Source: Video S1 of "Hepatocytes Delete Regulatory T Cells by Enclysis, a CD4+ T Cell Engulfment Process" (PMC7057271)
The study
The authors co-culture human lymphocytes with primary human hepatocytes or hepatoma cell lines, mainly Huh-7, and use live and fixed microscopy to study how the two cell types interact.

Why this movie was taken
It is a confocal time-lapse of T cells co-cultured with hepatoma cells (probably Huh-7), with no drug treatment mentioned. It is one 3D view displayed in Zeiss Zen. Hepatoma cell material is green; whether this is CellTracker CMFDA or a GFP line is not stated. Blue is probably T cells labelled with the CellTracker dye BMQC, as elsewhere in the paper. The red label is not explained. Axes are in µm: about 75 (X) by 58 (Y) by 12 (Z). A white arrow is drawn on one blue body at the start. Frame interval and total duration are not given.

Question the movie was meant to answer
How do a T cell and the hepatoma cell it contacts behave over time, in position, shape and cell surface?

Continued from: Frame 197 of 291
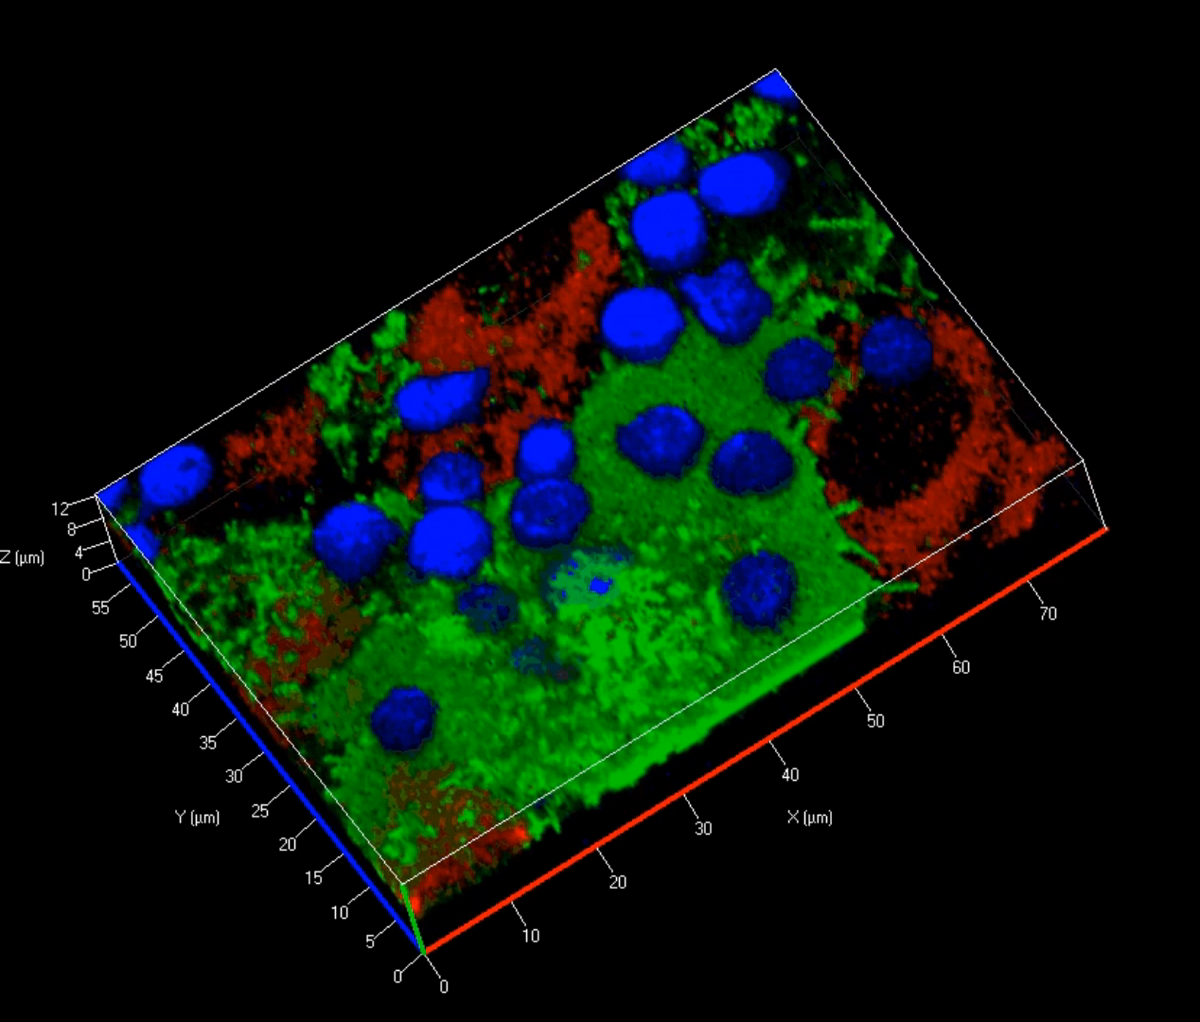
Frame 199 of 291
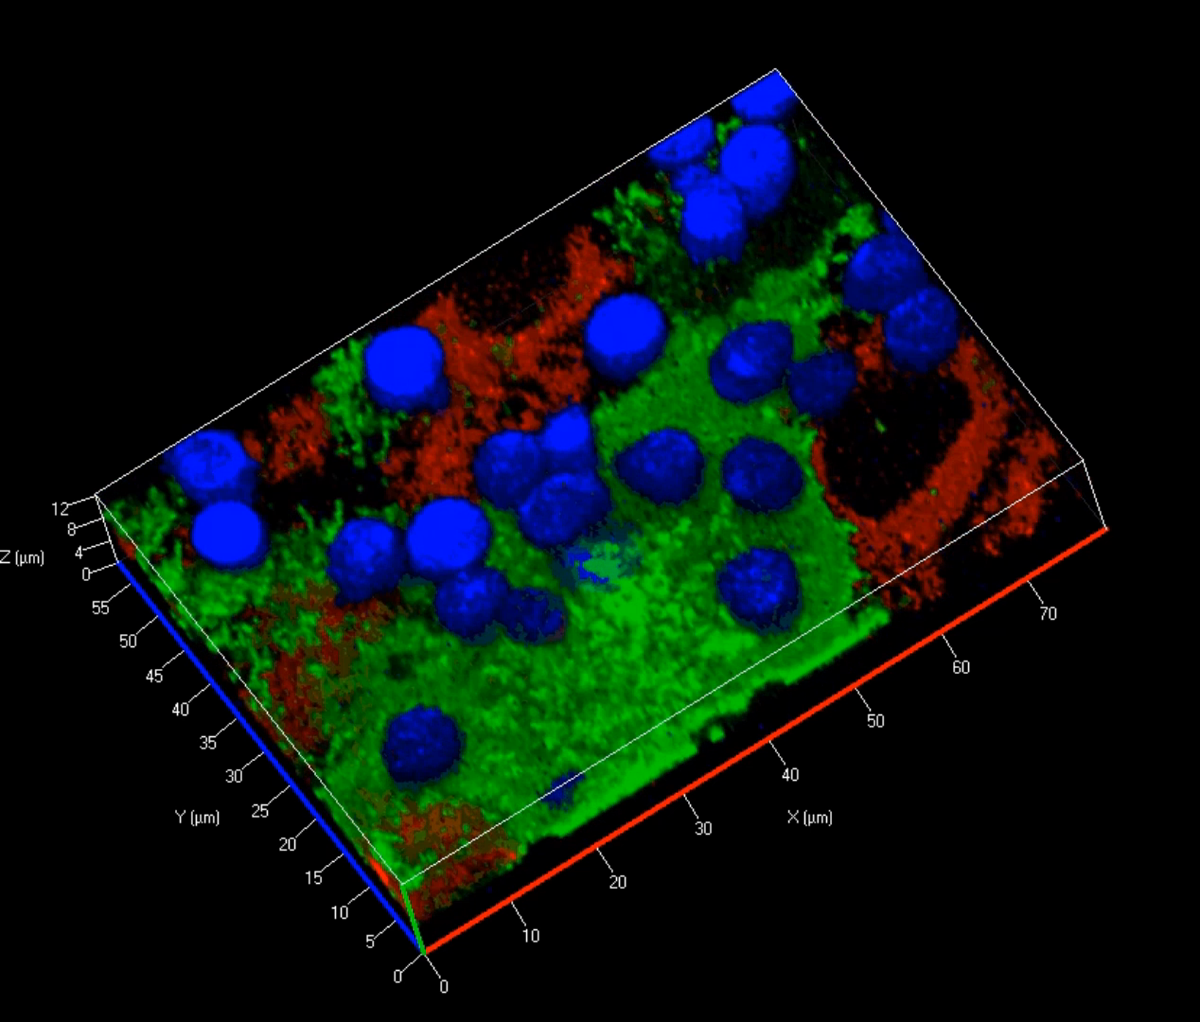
The contacted T cell now lies under hepatoma label, and its last bright spot is gone. Hepatoma label fills the middle of the veiled disc, and T cell dye shows only as ragged patches on one flank and a thin fringe on the far side. This need not mean that the cup closed in this jump. The cells have dropped together by about 1 to 2 µm within the imaged volume, so its upper limit now lies higher above the hepatoma cell and reveals surface that was previously cut off. A T cell still protruding there would have stayed visible, so hepatoma material covers it at this higher level, perhaps having done so already. Companion cross-sections of this time point agree, showing the T cell inside the thickened hepatoma body with hepatoma label beneath, on both flanks and mostly above. Engulfment is thus well supported, although a small gap could escape this resolution. It has shifted only slightly, while many uncovered T cells have rearranged.

Nearby, two dim, veiled T cell patches have been replaced by two adjoining T cells, one clearly exposed and the other still blended with hepatoma label. If these are the same cells, they have emerged or risen, so veiling can be reversible; the changed imaging level and newly arrived T cells are equally possible explanations. The hepatoma margin has also lost some of its long spikes.

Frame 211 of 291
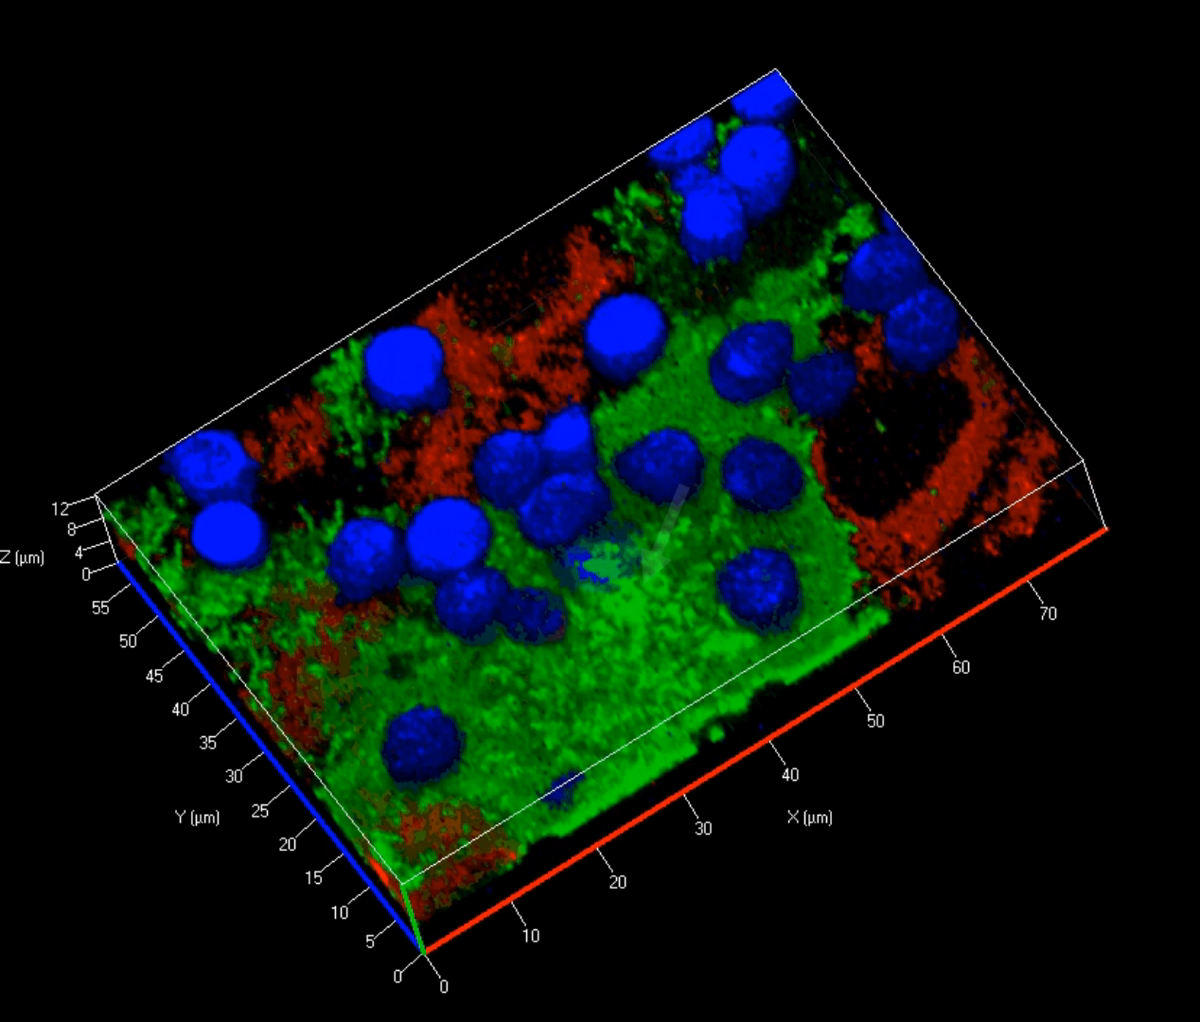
Neither the T cells nor the hepatoma cell visibly changes over this interval. The veiled disc, the hepatoma surface granules and the neighbouring T cells all match while a pointer fades in beside the disc, so this is probably one held time point. The pointer suggests that the authors follow the veiled body as the same contacted T cell, but it does not by itself show that engulfment is complete.

The held view supports covering over simple sinking. Several uncovered T cells on the same hepatoma sheet are also dim, and so probably low, yet they keep crisp outlines and speckled tops free of hepatoma label. The contacted T cell instead has a smooth central patch of mixed label and broken edges, and no tall collar stands around it. With the imaged volume now reaching higher above the cells, this patch is probably the roof of the pocket, not an open cup cut across by the volume's top. Ragged T cell dye on one flank may mark a remaining gap or a thinner cover, so sealing is still unproven.

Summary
Human T cells crawl over and around spread hepatoma cells, one of which folds its surface around a T cell and takes it into its body, probably driven by actin. The movie shows eleven time points, each held on screen. Clocks in companion movies of the same recording put them about 10 minutes apart, so the sequence covers a little over an hour and a half.

Until frame 136 the contacted T cell sits in a shallow hollow beside one curved fold. By 137 it has moved about 8 µm, and the fold has been rebuilt beside it. From 151 to 167 collars form, open and re-form as a closed ring while the T cell moves another 3 to 7 µm per jump, first toward the margin and then inward. Meanwhile the hepatoma body thickens and becomes covered with short ruffles. At 176 the T cell is embedded in that body and half of its exposed area is gone. It then hardly moves. By 191 only a small bright spot remains, and at 199 hepatoma label covers that too. From 199 to the end, frame 291, one time point is held while a pointer appears.

Most other T cells rearrange and stay visibly exposed. The simplest reading is cup-like wrapping leading to engulfment, with final sealing unproven.

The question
Largely answered. The contacted T cell first moves with its hepatoma wall (137–176), then stays nearly in place (179–199). It remains compact, with a dim notch or dent, which carries little hepatoma label and is probably its own feature. The hepatoma surface changes from folds to a ring (151, 165, 167), a thick collar (176–185) and finally a cover (191–291). Exposure does not fall steadily: it halves by 176, changes little until 185, and nearly vanishes at 191.

Frames 167, 185 and 199 show the sequence best. The top of the imaged volume cuts through the T cell until 191, and at 199 the cells drop 1 to 2 µm within the volume, so the loss of the last spot does not time closure. Companion cross-sections resolve much of the doubt: hepatoma label lines both flanks and the underside by 176 and lies mostly above the T cell at 199. Sinking of the T cell alone does not fit. The jumps still leave identity resting on position, and the T cell's later fate is not shown here.

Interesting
First, wrapping looks selective: at 185 and 211 several T cells on the same hepatoma sheet lack collars. In other work, hepatocytes capture CD4+ T cells, and regulatory T cells about three times more often than other CD4+ cells (PMC7247839), while blocking ICAM-1 reduces capture (PMC8089374). Subset, viability or earlier arrival could explain it here. Moderately sure; some covered T cells may be missed. Test by sorting subsets, adding a viability dye and blocking ICAM-1.

Second, the wall re-forms around a T cell that is still moving, and the T cell settles once it is embedded in the thick cell body. The pocket may trap it, or stopping may permit closure. Order is fairly certain, cause is not. Test with faster imaging of hepatoma F-actin and acute actin inhibition, separating effects on each cell.

Third, short ruffles spread over the hepatoma body from 155, far from the contact, before the T cell is embedded. Ruffling is described for this kind of capture (PMC7247839), but the spread could also be the host cell's own thickening. Sure of the ruffles, unsure of the link. Test by comparing hepatoma cells with and without a captured T cell.

Fourth, two veiled T cell patches near the cup (191) were replaced by adjoining T cells, one exposed (199). Some may slip under hepatoma membrane and re-emerge. Low confidence, because identities are uncertain and the imaging level changed. Test with sparse, differently coloured T cells and an antibody that reaches only exposed ones.

